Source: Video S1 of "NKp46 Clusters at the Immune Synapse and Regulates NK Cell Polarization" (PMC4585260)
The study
The authors change the level of the activating receptor NKp46 in human natural killer (NK) cells, by over-expression in the NK92 line or siRNA knock-down in primary cells, and examine the contact (immune synapse) these cells make with target cells.

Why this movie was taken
It is a representative live recording used to track lytic granules in a single NK cell meeting a target cell. The NK cell is an NK92 cell expressing NKp46-IRES-GFP (green; GFP reports NKp46 expression level, not receptor position), pre-loaded with LysoTracker DND-99 (gray to white; labels lytic granules). Target cells carry the membrane dye DiD (red); they are 721.221 or HepG2, and the caption does not say which. Spinning disk confocal, 100x objective, 37°C, one merged panel, one frame per 10 s, played at 7 frames/s. The printed clock (mm:ss) counts from initial interaction and runs from 00:00 to 17:30. No scale bar is visible.

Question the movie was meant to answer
Where are the lytic granules in the NK cell relative to the target cell contact, and does this change over time?

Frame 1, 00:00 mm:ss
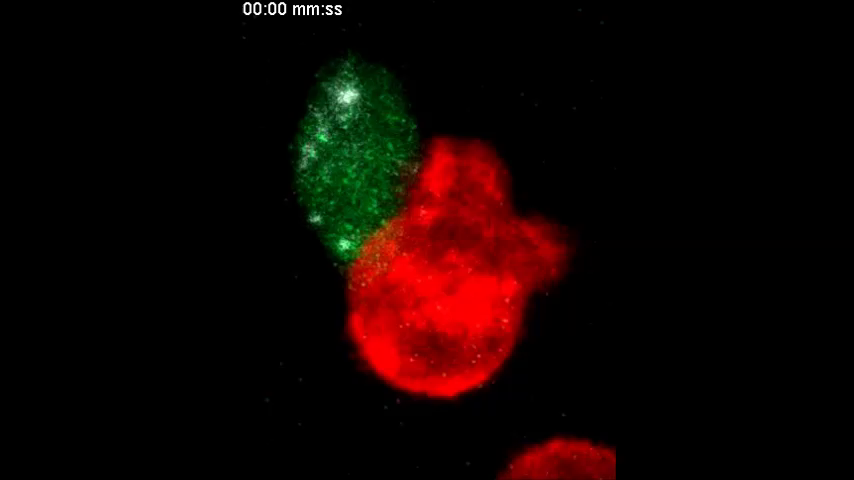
The natural killer (NK) cell kills by delivering perforin and granzymes, stored in acidic lytic granules, into a cell it has gripped. Known from other work: when activating receptors such as NKp46 bind ligands on the target, signalling gathers granules by dynein along microtubules to the centrosome, actin reorganizes at the synapse, and the centrosome then carries the granules to the contact, where some fuse with the membrane. Because granules can converge before the cell commits to killing, their approach to the synapse is the informative step. This NK92 cell over-expresses NKp46, and the movie asks whether its granules make that journey.

At time zero the NK cell already adheres to the DiD-labelled target along one flank and its lower end, where the signals of the two cells overlap, probably because the membranes are tilted or stacked in depth. Its granules are not yet polarized: the largest LysoTracker cluster lies at the pole far from the target, more are scattered along the flank facing away, and one bright spot sits in the tip beside the contact edge. GFP fills the cell, confirming expression but not showing where NKp46 is. The lobed target could be one irregular cell or several cells touching.

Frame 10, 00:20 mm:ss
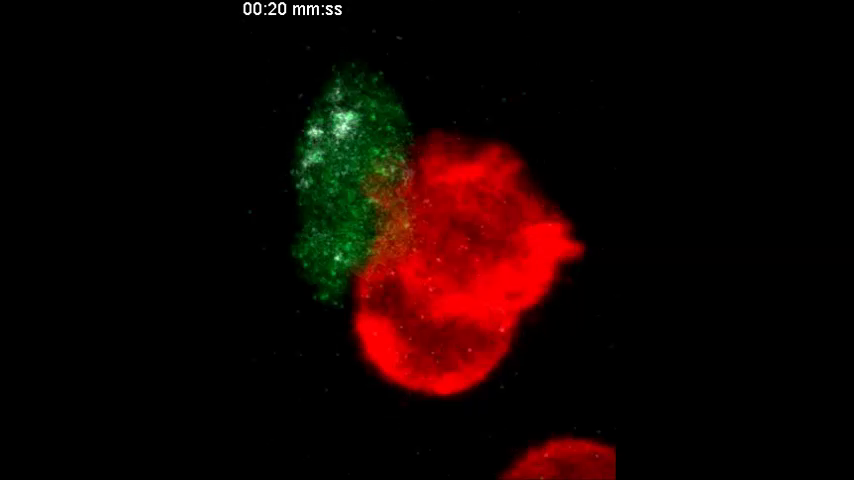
The NK cell is enlarging its grip on the target before its granules have polarized. In 20 s the zone where GFP and DiD overlap spreads up the NK flank, while the cell's lower end pushes past the old contact edge as a free protrusion. Spreading this fast probably reflects actin-driven membrane extension and adhesion, which in other NK cells precede centrosome movement, although tilting of either cell could also widen the overlap.

The target is reshaping too: its upper lobes fill out and the notch between them closes, so part of the new contact may come from the target pressing in.

The main LysoTracker cluster shifts slightly away from the far pole and breaks into clumps, but the whole cell body also moves that way, so this is not yet clear transport. Most granules still sit in the half away from the contact. The spot near the lower tip persists but is dimmer, which could mean it left focus and is not evidence of release.

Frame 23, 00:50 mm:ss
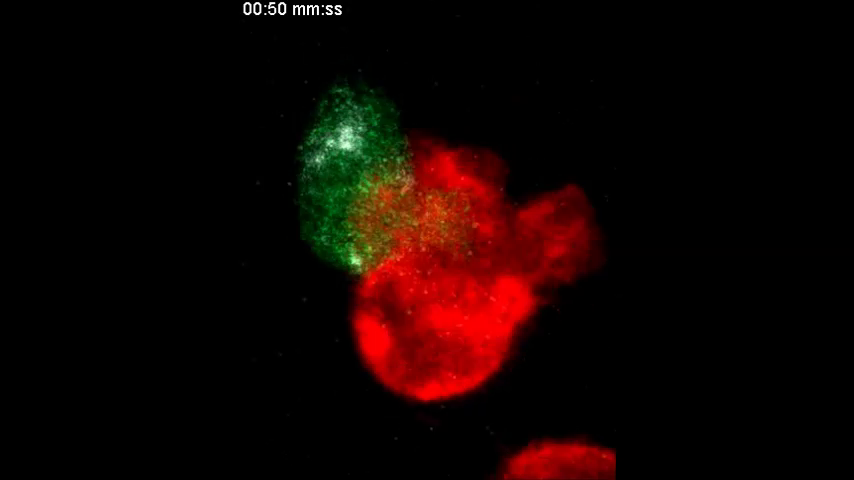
The NK cell is now committing its cytoplasm to the target, while most of its granules stay behind. Its free lower protrusion is withdrawn by 00:30, so that extension was transient. A broad GFP-filled process then advances over or under the target, reaching well past the old contact edge by 00:50. GFP is soluble, so this is cell body extending, probably driven by actin polymerization at the contact, although target movement may add to the overlap.

The LysoTracker clumps along the outer flank draw together into a more continuous cluster, which could be early dynein-driven convergence. The cluster stays in the far half and shifts only about as much as that end of the cell, so granules may be gathering but have not polarized. The spot at the lower contact edge brightens again, favouring focus or movement over release as the reason it dimmed.

The target pushes a thin lobe away from the NK cell, probably its own membrane motility; this alone does not indicate injury.

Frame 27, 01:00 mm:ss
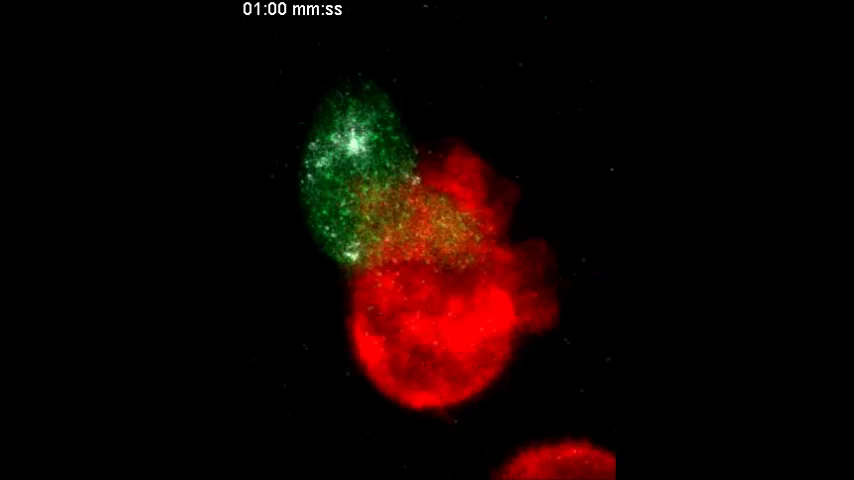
The NK cell is now drawing its granules together, with little sign yet of carrying them to the target. The loose LysoTracker cluster tightens into one compact bright focus with a few separate clumps along the outer flank. This fits dynein pulling granules inward along microtubules, and the focus probably marks the centrosome, although the centrosome is unlabelled and a granule group coming into focus would look similar. The focus moves slightly toward the target, but the cell's contact-side shoulder moves about as much, so polarization is not established.

Some granules already lie at the contact's margins: the lower group persists, and a small one sharpens at the upper edge. These probably sat near the membrane beforehand rather than arriving from the main cluster.

The GFP-filled process broadens further across the target, so spreading still outpaces granule delivery. The target's outer lobe shortens and swings downward within 10 s, supporting active membrane motility in a target that otherwise stays intact.

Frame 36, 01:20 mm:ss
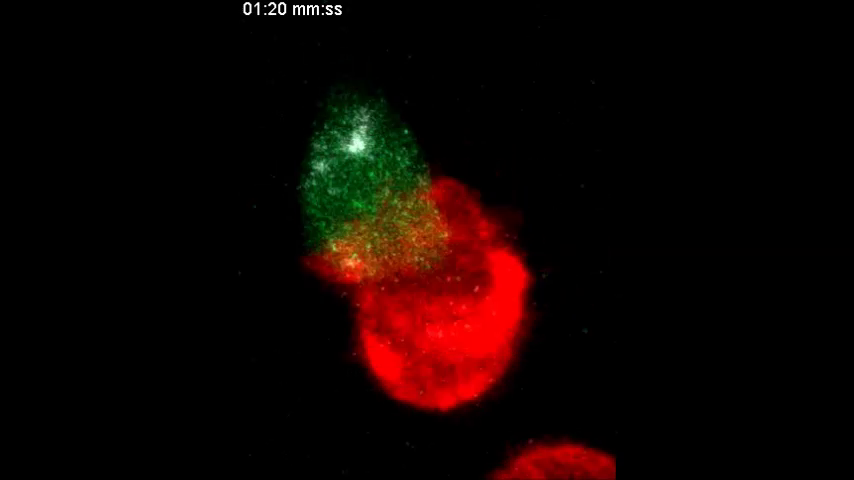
The NK cell and target are remodelling their contact into a broader, more compact interface, while the main granule store stays behind it. By 01:10 the GFP-DiD overlap reaches across to the NK cell's outer flank. By 01:20 the farthest part of the NK process has pulled back, and a DiD-labelled target lobe extends beneath the lower NK end. The target is therefore helping to build the contact, and the advance described earlier was partly reversible. This back-and-forth probably reflects actin-driven protrusion and contraction in both cells. The target also draws in its outer lobe, with no sign of injury.

The LysoTracker focus stays compact, now with a short tail toward the far pole, and holds nearly the same position as the NK cell reshapes around it. Convergence thus persists without clear polarization. The lower granule group now lies under or over target membrane because the target moved there, so this is not delivery. The small upper-edge group is no longer distinct, but lost focus could explain that as well as release.

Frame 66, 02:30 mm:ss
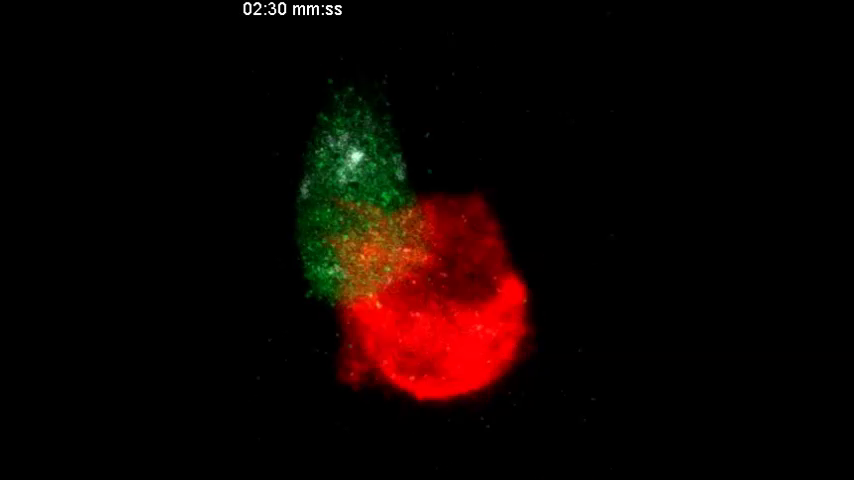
The NK cell is stretching along its target, but its granules still do not lead the way. Its lower end pushes down the target's flank from 01:40 while the far pole stays in place, so the cell becomes longer and narrower, probably through actin-driven spreading on an adhesive surface. The target lobe beneath that end first rides up over the NK cell's outer flank, then withdraws by 02:20, leaving that side free of DiD. The overlap recorded there earlier was thus partly a passing target protrusion.

The main LysoTracker focus stretches along the cell axis around 01:50, then shrinks and sits slightly nearer the target. Because the cell lengthens too, its relative position barely changes. Looser granules now surround it, with separate groups on both flanks and in the lower tip, so convergence is incomplete and perhaps partly reversible; focus or dye bleaching could also explain the dimming.

The target's rounded bulges on the side away from the NK cell smooth out by 02:30, which argues for motility rather than lethal blebbing.

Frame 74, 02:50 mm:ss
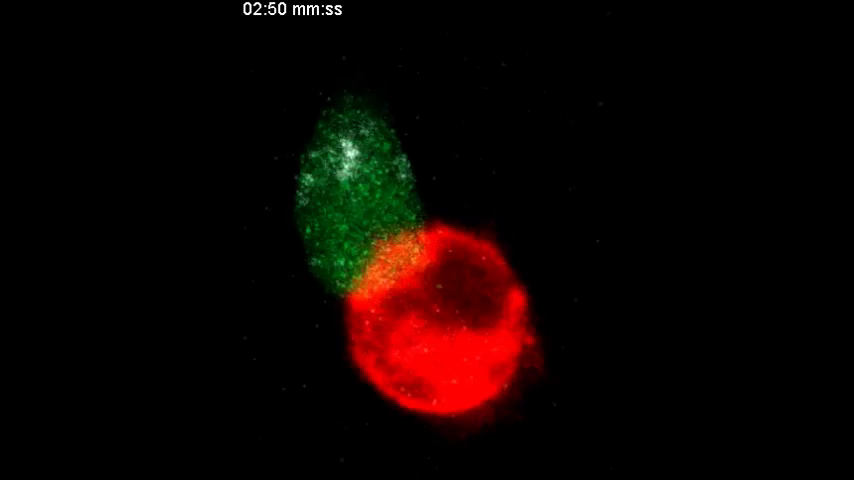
The two cells are consolidating a loose, overlapping contact into a narrow, well-defined interface. By 02:40 the target has begun to draw in its angular upper lobe and lower-side skirt, and by 02:50 it is nearly spherical. The GFP-DiD overlap shrinks to a short oblique band as the NK cell shortens and its far pole pulls in. This probably reflects actomyosin tension rounding both cells, with adhesion holding them together, although a focus shift could sharpen the outline. Much of the earlier broad overlap was thus stacked membrane rather than stable synapse.

The target now looks like one cell, making the earlier several-cell reading unlikely; its DiD-poor region is probably the nucleus. Perforin-damaged targets can round up, but a smooth rim and no visible granule delivery favour ordinary contraction.

The main LysoTracker cluster stretches along the NK axis without advancing. Because the contact edge has receded, the granules now lie farther from it, so the synapse is tightening ahead of polarization.

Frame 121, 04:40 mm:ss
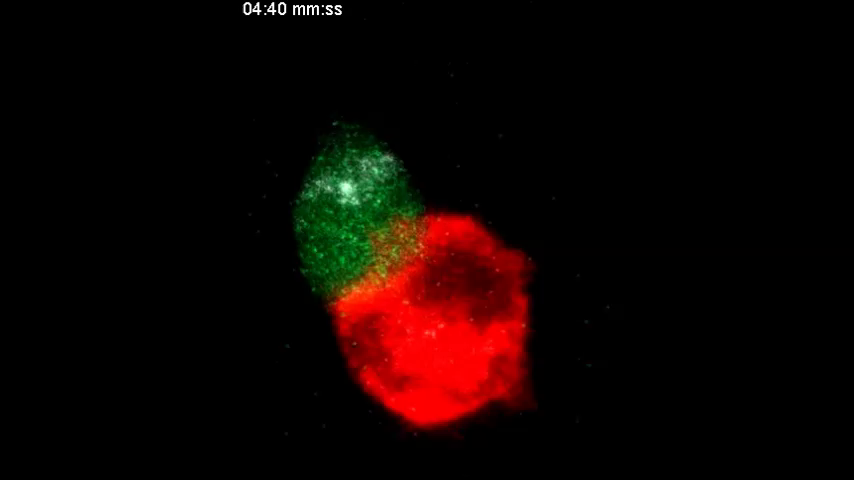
The NK cell brings its main granule store closer to the target mostly by shortening, with only a slight advance of granules through its cytoplasm. Between 02:50 and 04:00 the main LysoTracker focus shifts toward the contact as the far pole draws in, while the lower NK end stays nearly fixed. Its depth rises only from about a quarter to a third of the cell's length, then slips back a little by 04:40. Some transport is possible, as when a centrosome is drawn toward the synapse by contact-anchored dynein, but cell contraction explains most of the shift and the centrosome is unlabelled. Granules from both flanks come to form a loose band around the focus, so gathering continues.

The contact persists, and from 04:20 its upper part broadens again into a dimmer GFP-DiD overlap. Part of the narrowed gap between granules and contact therefore reflects membrane spreading or stacking.

The target sends out thin veils away from the NK cell, first along its side, then its lower end, and becomes angular by 04:40. This renewed motility further weakens the idea that its earlier rounding was lethal.

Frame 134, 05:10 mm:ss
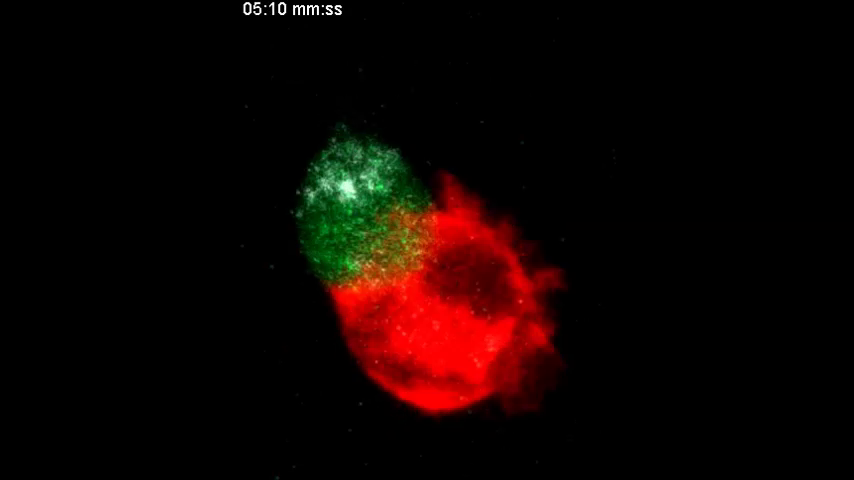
The NK cell is broadening its contact while its granule advance pauses. The GFP-DiD overlap grows from an oblique band into a wide zone with a rounded front bulging into the target, as the NK cell's lower end draws up and the cell becomes shorter and rounder. This probably combines NK spreading with the target being pulled or pressing closer, since the target's lower margin also shifts toward the NK cell.

The main LysoTracker focus wavers slightly away from the contact by 05:00, then is back at its earlier position by 05:10. Looser granules fill more of the far half around it, so the narrowing gap to the overlap comes from the contact edge rather than transport. Faint specks near the lower contact are too close to background flicker to count as delivery.

The target sends out a thin spike by 04:50, then ragged veils along its outer side and beside the upper contact edge. These angular, sheet-like shapes suggest actin-driven ruffling more than the rounded blebs of apoptosis.

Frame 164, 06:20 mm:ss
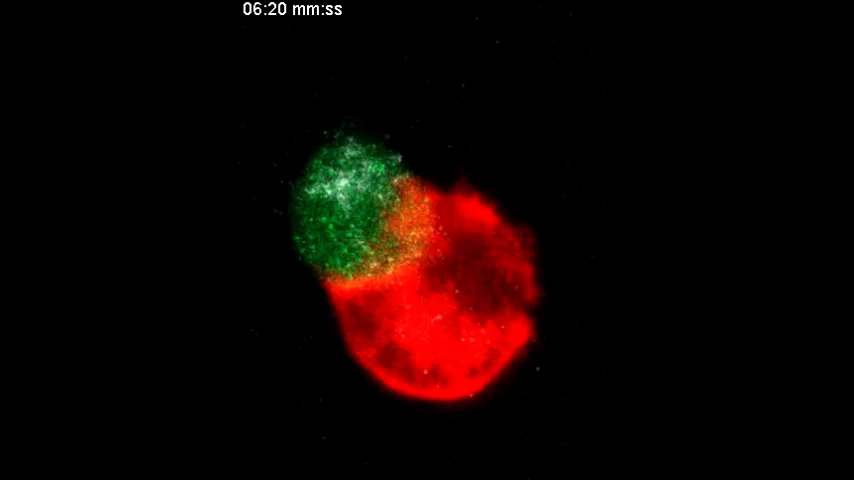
The NK cell briefly shows a small granule group beside the contact while its main store stays gathered in the half away from the target. A faint LysoTracker cluster is compact near the lower contact at 05:20, loosens at 05:30 and is gone by 05:40. With no trail from the main store, these were probably local granules passing through focus or dispersing; fusion is possible but not shown. The main focus keeps about the same depth in the cell, dims at 05:50, recovers by 06:00 and ends more diffuse among looser granules, which fits slight loosening or focus better than release. The centrosome, if it lies at this focus, has probably not docked.

The GFP-DiD overlap climbs the NK cell's upper shoulder by 06:20 and becomes richer in DiD as the NK cell rounds. The target membrane is probably wrapping over that shoulder, so a wider overlap need not mean a larger synapse.

The target withdraws its protrusions: the upper spike folds over by 05:50 and is absorbed, and the outer-side veil re-extends at 05:40 before retracting by 06:20. The compact, intact outline suggests another cycle of contraction, with no evident lethal injury.

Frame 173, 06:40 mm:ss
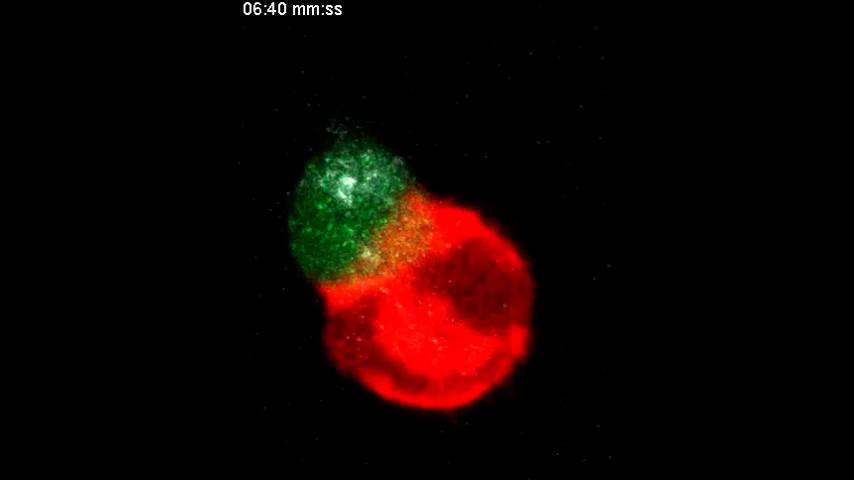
The NK cell regathers its granules, and a small group now shows beside the contact. The main LysoTracker focus is compact and bright again by 06:30 and stays so at 06:40, at nearly the same depth in the cell. This supports the earlier reading that its dimming was loosening or lost focus, not release, and argues that the store remains clustered, probably around an undocked centrosome.

At 06:40 a pale LysoTracker patch stands out at the inner margin of the GFP-DiD overlap, near its lower end. It is not distinct at 06:30 and no trail links it to the main focus, so it could be local granules coming into focus, like the brief group at 05:20, as easily as a new arrival; it would need to persist to count as delivery.

The target rounds up and smooths its outer side, while its DiD-poor region, probably the nucleus, becomes sharply outlined. The overlap recedes from the NK cell's upper shoulder, supporting the idea that target membrane was wrapping there temporarily. The target rim stays intact.

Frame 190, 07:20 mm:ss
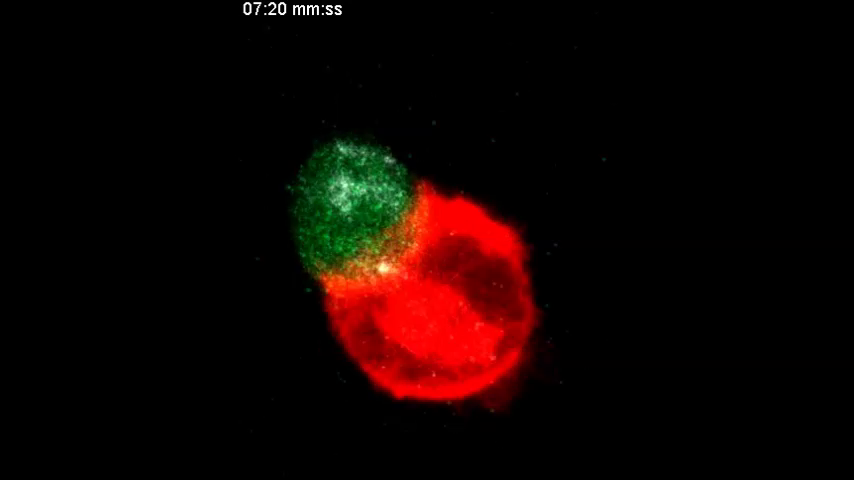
The NK cell now holds a small granule group at its synapse, while its main store stays behind. The pale LysoTracker patch seen at 06:40 persists, so it was not flicker. It shifts toward the target side of the overlap and brightens into a compact spot by 07:00, then loosens into several specks at 07:10 and is compact again at 07:20. Because the signal recovers, the loosening looks like granules jostling or changing focus rather than release.

The main focus becomes dimmer and more diffuse by 07:20 without advancing, and no granules are seen crossing between the two groups. Local granules gathering under the contact membrane are therefore at least as likely as transfer from the main store, and the centrosome has probably still not docked.

The GFP-DiD overlap narrows to a curved band as the NK cell's far tip draws in and the cell rounds, again tightening the interface. The target extends a faint veil from its outer lower side, but its rim remains intact.

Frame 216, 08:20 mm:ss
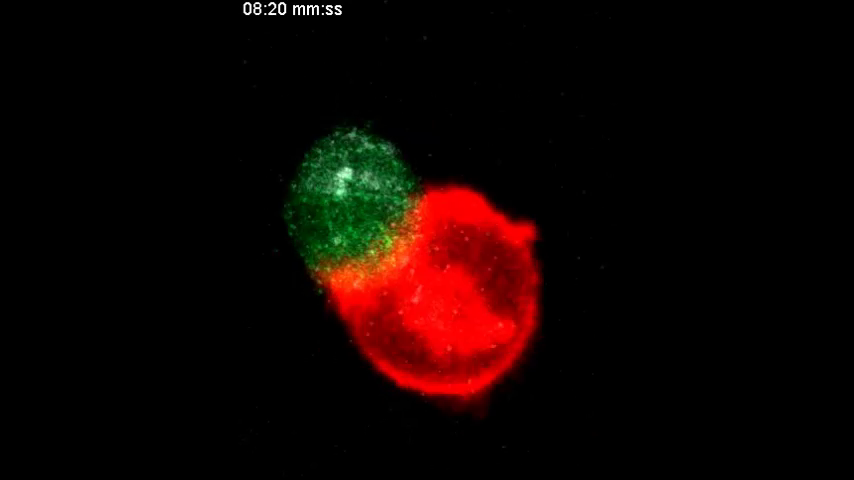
The NK cell loses its visible granule group at the synapse while its main store stays gathered in the far half. The contact group dims at 07:30, re-forms by 07:40 and shifts slightly back toward the NK side by 07:50. It is only faint specks at 08:00 and no longer distinct by 08:20. Fusion with the membrane would erase LysoTracker signal as the granule's acidity dissipates, so release is possible, but dispersal or loss of focus fits equally well because this group has faded and recovered before.

The main store, spread into a band at 07:50, is a compact bright focus again by 08:00 and stays so at 08:20. It shifts slightly with the NK cell's far end, away from the target, leaving a granule-poor zone behind the contact. Granules thus stay convergent but not polarized, and the centrosome has probably not docked.

The target pushes out a blunt knob on its upper outer side from 07:50 and a brief spike at its lower end at 08:10. Its intact rim and continued motility give no sign of a lethal hit.

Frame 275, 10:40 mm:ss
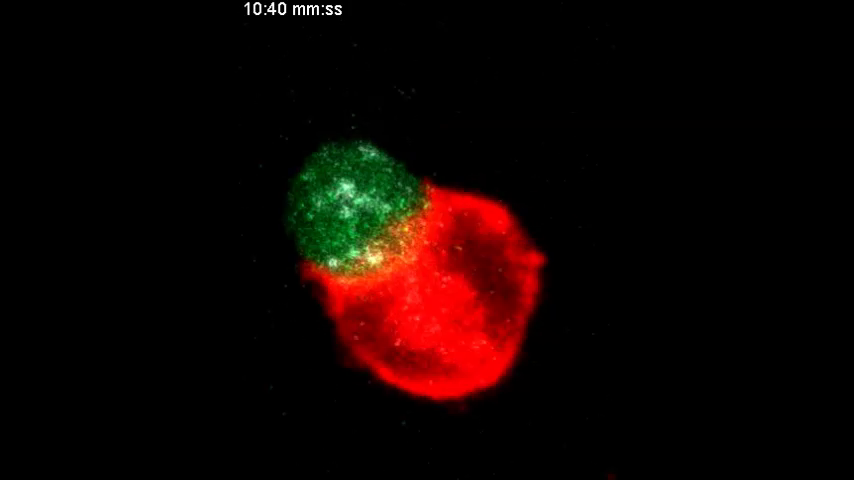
The NK cell rebuilds a granule group at its synapse, while its main store remains behind. LysoTracker spots reappear at the lower contact by 08:40, form two clumps along the contact around 09:20, nearly fade at 09:50, return by 10:00 and again make two bright clumps by 10:40, one within the GFP-DiD overlap and one near its lower edge. The contact now holds roughly a fifth of the cell's LysoTracker signal, slightly more than during the 07:00-07:50 group. The quick return makes dispersal or lost focus likelier than release as the reason the group vanished at 08:20, although replacement by new granules is possible.

The main store shifts toward the target by 08:40 and then stays about a third of the way along the cell, loosening into a broad cluster by 10:40. The NK cell now has two granule pools, and without visible transfer between them, local recruitment remains as plausible as supply from an undocked centrosome.

The target keeps ruffling at its outer side and spreads a lip around the NK cell's lower end, with no evident lethal injury.

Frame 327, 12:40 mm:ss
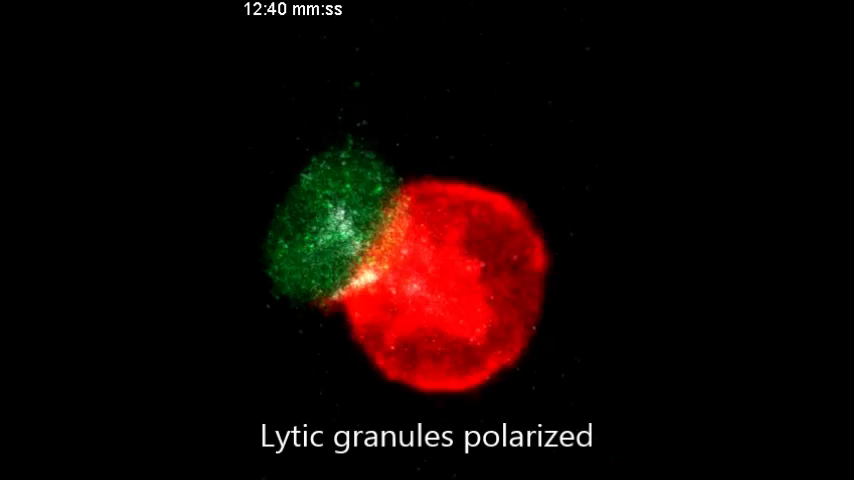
The NK cell now shifts much of its granule load to the synapse, the clearest polarization so far. From 11:10 the contact LysoTracker group grows, and by 12:00 it holds about half of the cell's signal, up from about a fifth. The signal elsewhere in the cell falls by about a third while the total barely changes, which favours granules moving to the contact over a mere change of focus, though no crossing is seen. The authors' label declares polarization from about 12:00. At 12:10 the contact signal drops by about a third without a gain elsewhere, through release or lost focus; the remaining group flattens along the interface by 12:40.

The main focus hardly moves until 12:00, then reaches mid-cell by 12:40 as the NK cell swings around its contact and its lower end spreads. Granules therefore lead and the centrosome, if it is there, lags undocked.

The target rounds up with an intact rim, but its interior changes: pale LysoTracker specks more than double in total signal and draw toward the contact. Acidic target organelles that took up dye leaked from the NK cell are a likely source; strong DiD bleeding into that channel could contribute.

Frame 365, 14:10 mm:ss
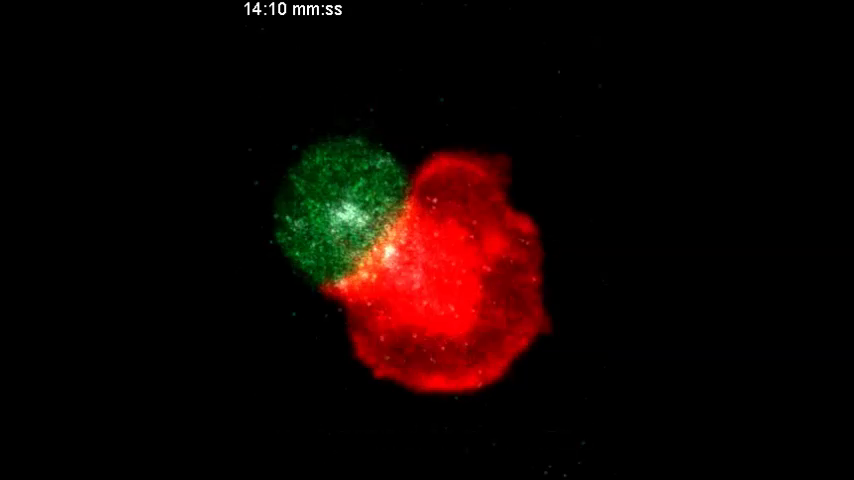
The NK cell moves its contact-held granules from the edge of the synapse toward its middle while the main store waits behind. The flattened LysoTracker group condenses into one large clump by 13:10, splits at 13:30, and by 14:10 is a smaller but still bright clump farther up the interface, about half its 13:10 area, with specks left near the lower margin. The NK cell's lower end draws up as it rounds, so the shift is probably part cortical flow or transport and part whole-cell reshaping. Partial fusion could explain the smaller clump, but dispersal or lost focus fits too.

The main store tightens by 13:20 at about mid-cell without closing its gap to the contact, so docking of the centrosome, if it is there, remains unlikely.

The target's LysoTracker specks keep brightening and most now crowd behind the synapse, probably endosomes or lysosomes moving there. In other tumour cells such organelles gather at the contact with a killer cell (PMC4785227, PMC11458426), but dye bleed-through is not excluded. The target also raises a broad, ragged lobe beside the upper contact edge from about 13:40, probably renewed protrusion although an early bleb is possible, and shows a DiD-rich patch near its outer side from about 13:00. It is not visibly ruptured.

